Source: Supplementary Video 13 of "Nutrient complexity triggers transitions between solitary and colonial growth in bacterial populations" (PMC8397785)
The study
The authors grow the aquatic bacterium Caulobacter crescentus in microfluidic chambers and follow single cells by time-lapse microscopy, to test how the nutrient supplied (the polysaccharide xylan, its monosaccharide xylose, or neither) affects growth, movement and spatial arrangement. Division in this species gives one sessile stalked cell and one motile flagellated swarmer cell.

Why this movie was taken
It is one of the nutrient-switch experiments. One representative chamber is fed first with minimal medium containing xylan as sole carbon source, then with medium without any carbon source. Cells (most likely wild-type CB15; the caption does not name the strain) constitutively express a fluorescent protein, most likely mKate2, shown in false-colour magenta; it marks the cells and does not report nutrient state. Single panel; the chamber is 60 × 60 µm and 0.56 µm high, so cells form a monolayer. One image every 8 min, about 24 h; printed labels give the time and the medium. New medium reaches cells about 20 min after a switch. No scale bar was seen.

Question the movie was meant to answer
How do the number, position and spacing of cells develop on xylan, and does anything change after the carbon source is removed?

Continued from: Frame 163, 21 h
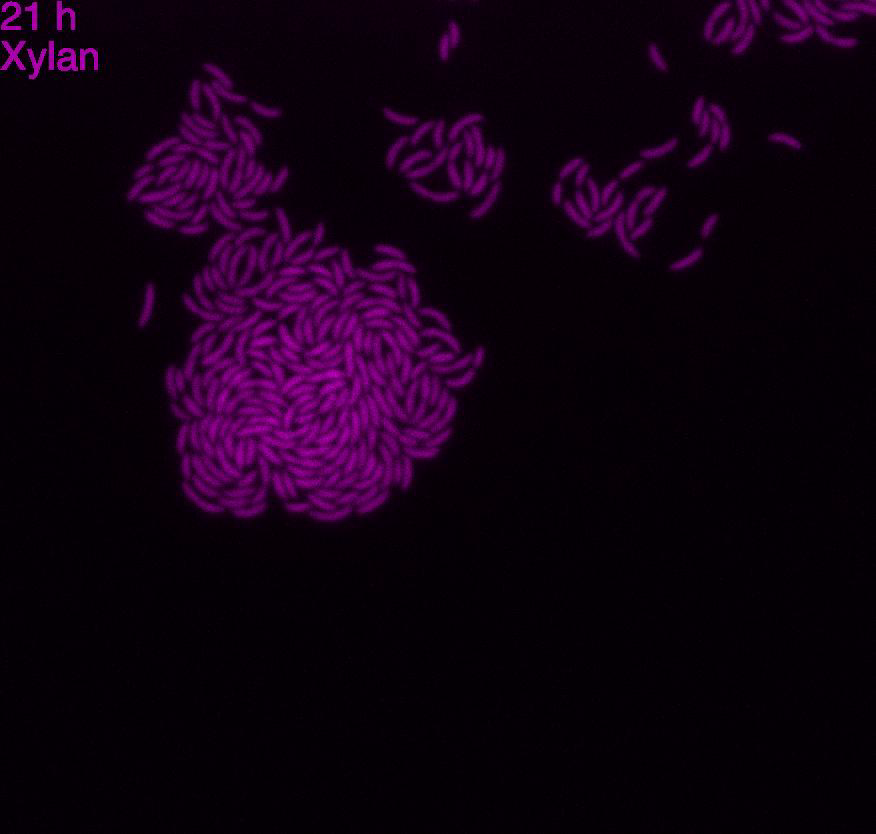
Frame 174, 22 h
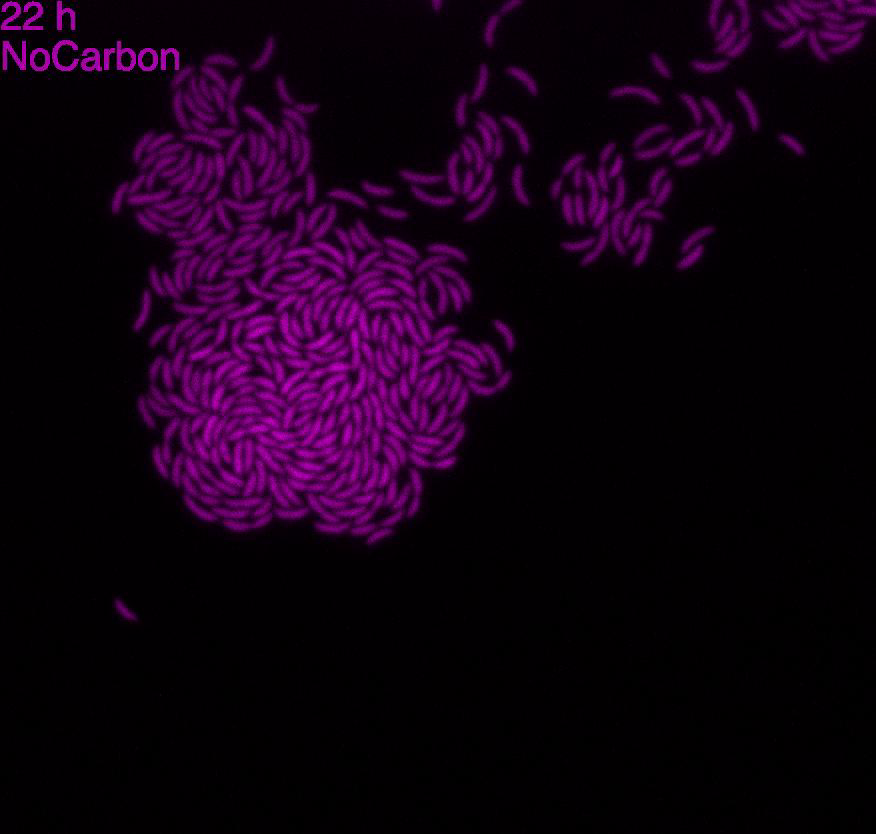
The colony comes apart abruptly soon after the label changes to carbon-free medium. Before that, xylan-fed cells keep growing: the nearest founder site fuses with the big cluster, whose margin advances only modestly. The middle group already stretches into lobes and cells move among the settlers, but packed cells elsewhere keep their neighbours.

In the first 8 minutes under the new label almost nothing changes. Over the next two images the middle group breaks up, strings of cells run toward the cluster, the nearer settler group splays open, gaps spread through the merged founder site, and a lone cell appears in empty space. Rearrangement this quick cannot be growth. It is patchy: the side of the big cluster facing away from the other groups hardly moves, and a lone cell beside the cluster stays put, so firm attachment or tight packing probably restrains some cells.

With a medium delay of roughly 20 minutes, this timing fits cells responding as xylan and its breakdown products begin to wash out, probably by releasing contacts and swimming. A switching disturbance is less likely, because packed patches in the paper's xylan-to-xylan movie stay packed after the switch.

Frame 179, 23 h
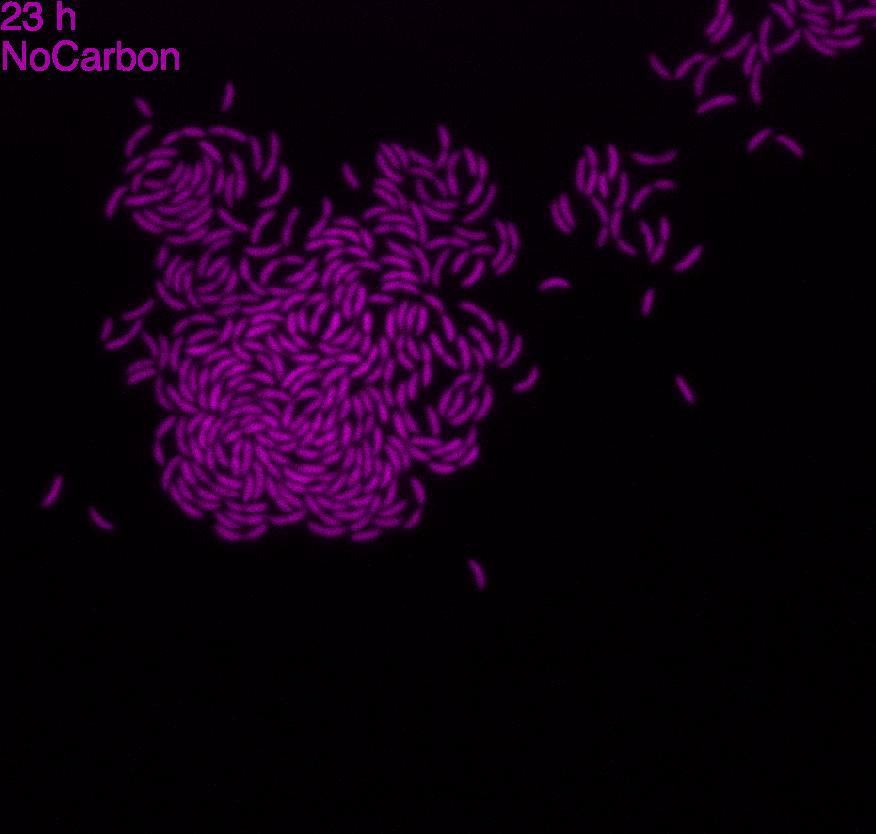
With carbon-free medium now due to have reached the cells, the colony keeps loosening, and cells probably trade packed contact for movement. Gaps widen through the side of the main patch facing the middle group and in the neck joining it to the former founder site, while single cells turn up in empty space on several sides. Two faint smears near these edges are probably cells moving during exposure, which supports swimming, though drifting cells would smear too.

Loosening is uneven: the patch's far side stays dense and its cells keep almost the same neighbours, perhaps because holdfasts and tight packing restrain them. Nor do all cells leave, since the middle group shifts toward the main patch and joins it as a loose lobe. The settler groups keep rearranging and now shed cells too.

Movement outlasting the switch makes a single pressure pulse less likely, but changed flow is still possible. The total area covered by cells stops rising and begins to fall, so growth no longer outpaces departures; any remaining growth is hard to judge amid this rearrangement.

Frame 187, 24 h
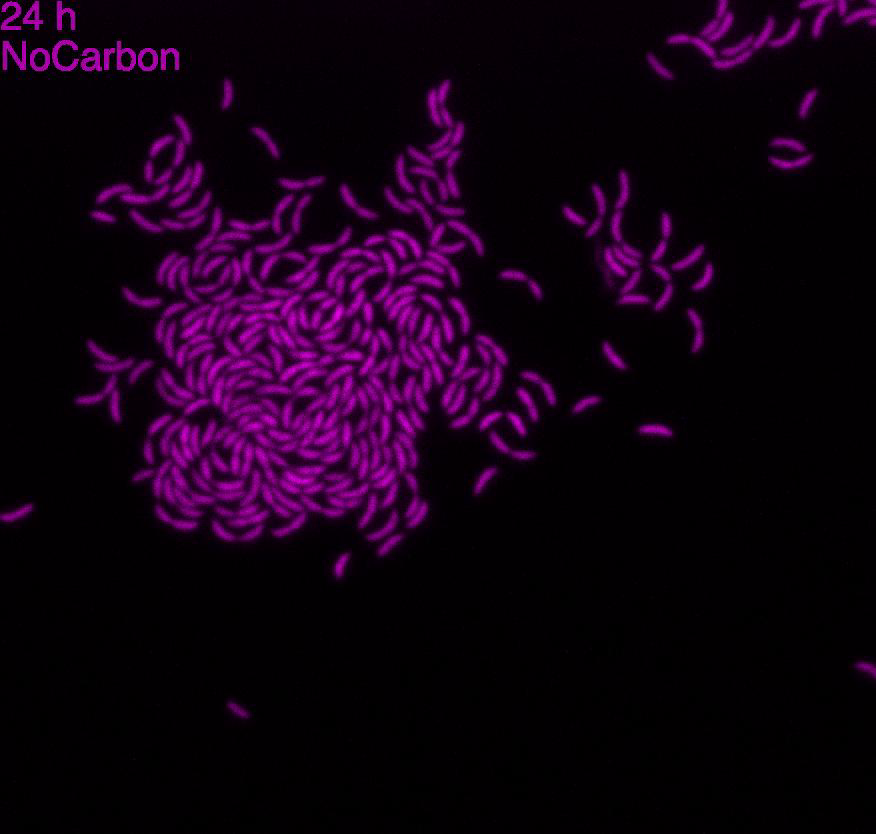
Without a carbon source, the colony now loses cells faster than it replaces them, and dispersal outlasts any brief switching pulse. The former founder site falls from about 45 bodies to about 20, and the middle group's lobe thins to a strand, so its joining the patch was temporary. The corner settlers thin too. Far fewer free cells are in view than have gone, so many have probably left the imaged area.

Several cells crossing from the patch's flank join the nearer settler group, so leavers can reattach. Small gaps now open even in the dense side, and its edge sheds cells.

Beside the patch, a few cells form a star with their poles together and keep it for about half an hour, which suggests holdfasts joining cell to cell. A lone cell near the founder site stays put, probably surface-anchored. Kinked pairs may be finishing divisions begun on xylan.

Swimming triggered by the loss of xylan fits best. Starvation need not be the signal: in the paper's xylan-to-xylose movie, packed cells also scatter, although xylose can feed them. Flagella are invisible here, and altered flow isn't excluded.

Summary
*Caulobacter* probably breaks xylan down outside the cell and imports the products, while division produces one daughter that stays and one that can leave. On xylan, three scattered founders grew and divided by 3 h, but most free daughters left, so numbers barely rose until about 6 h. From about 6 to 9 h, a mobile cell held its place, divided, and was joined by cells that stayed. This group went from 5 cells at 9 h to about 15 at 12 h, 45 at 15 h, 90 at 18 h and at least 150 at 19 h, doubling roughly every two hours until 18 h. Then the big cluster alone slowed: its area doubled in about 2.5 h, and near 21 h in about 3.5 h, while a small neighbouring site kept close to two hours. Mobile cells kept founding new groups. About 8-16 minutes after the label changed to carbon-free medium at 22 h, packed groups abruptly loosened; by 24 h small groups had thinned, single cells were scattered, and some leavers had joined other groups. Holdfasts and swimming probably explain the staying and leaving, but neither is visible.

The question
The movie answers most of it. It shows clearly that on xylan, numbers rise from three cells to hundreds and spacing shifts from scattered singles (0 and 3 h) to a compact monolayer with satellite groups (15 and 21 h), mainly because daughters stay. After carbon removal, spacing widens and cells disperse (22 to 24 h), although much of the main patch remains. Only limited movement preceded the label; the general break-up came close to the expected arrival of the new medium. The paper's xylan-to-xylan movie shows no such break-up, so switching alone is an unlikely cause. But its xylan-to-xylose movie does show cells scattering, later after its label, although xylose can feed them. Loss of xylan therefore explains both movies better than starvation alone. These are single chambers, and growth without carbon can't be measured.

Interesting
First, daughters mostly left before about 6 h, then increasingly stayed. Local sugar or cell density may promote early attachment. The shift is clear, its cause uncertain, because founder sites varied. Seeding cells at different densities, with wild-type and holdfast or pilus mutants, would test it.

Second, the largest patch slowed from about 18 h while its small neighbour did not, so crowding probably costs cells sugar before any switch. Yet after the switch the dense patch's far side kept its neighbours while small groups and the facing flank broke up. Attachments, trapping by neighbours, or residual sugar could restrain those cells. I am fairly sure of both differences, but not of the reasons. Tracking growth and movement by distance from the edge, with a fluorescent tracer for medium arrival, would separate these explanations.

Third, what signals departure? Carbon starvation is known to hold *Caulobacter* in the motile swarmer stage (PMC10723716), which could reduce reattachment but would not by itself release cells within minutes. Cells might instead sense the loss of xylan, or simply lose something that holds them together. Repeating both switches in flagellum and holdfast mutants would test this. Several cells beside the patch near 24 h lie in a star with their poles together, resembling the rosettes in which stalked cells join by their holdfasts (PMC7568532); lectin staining of holdfasts would show whether they are stuck to one another.

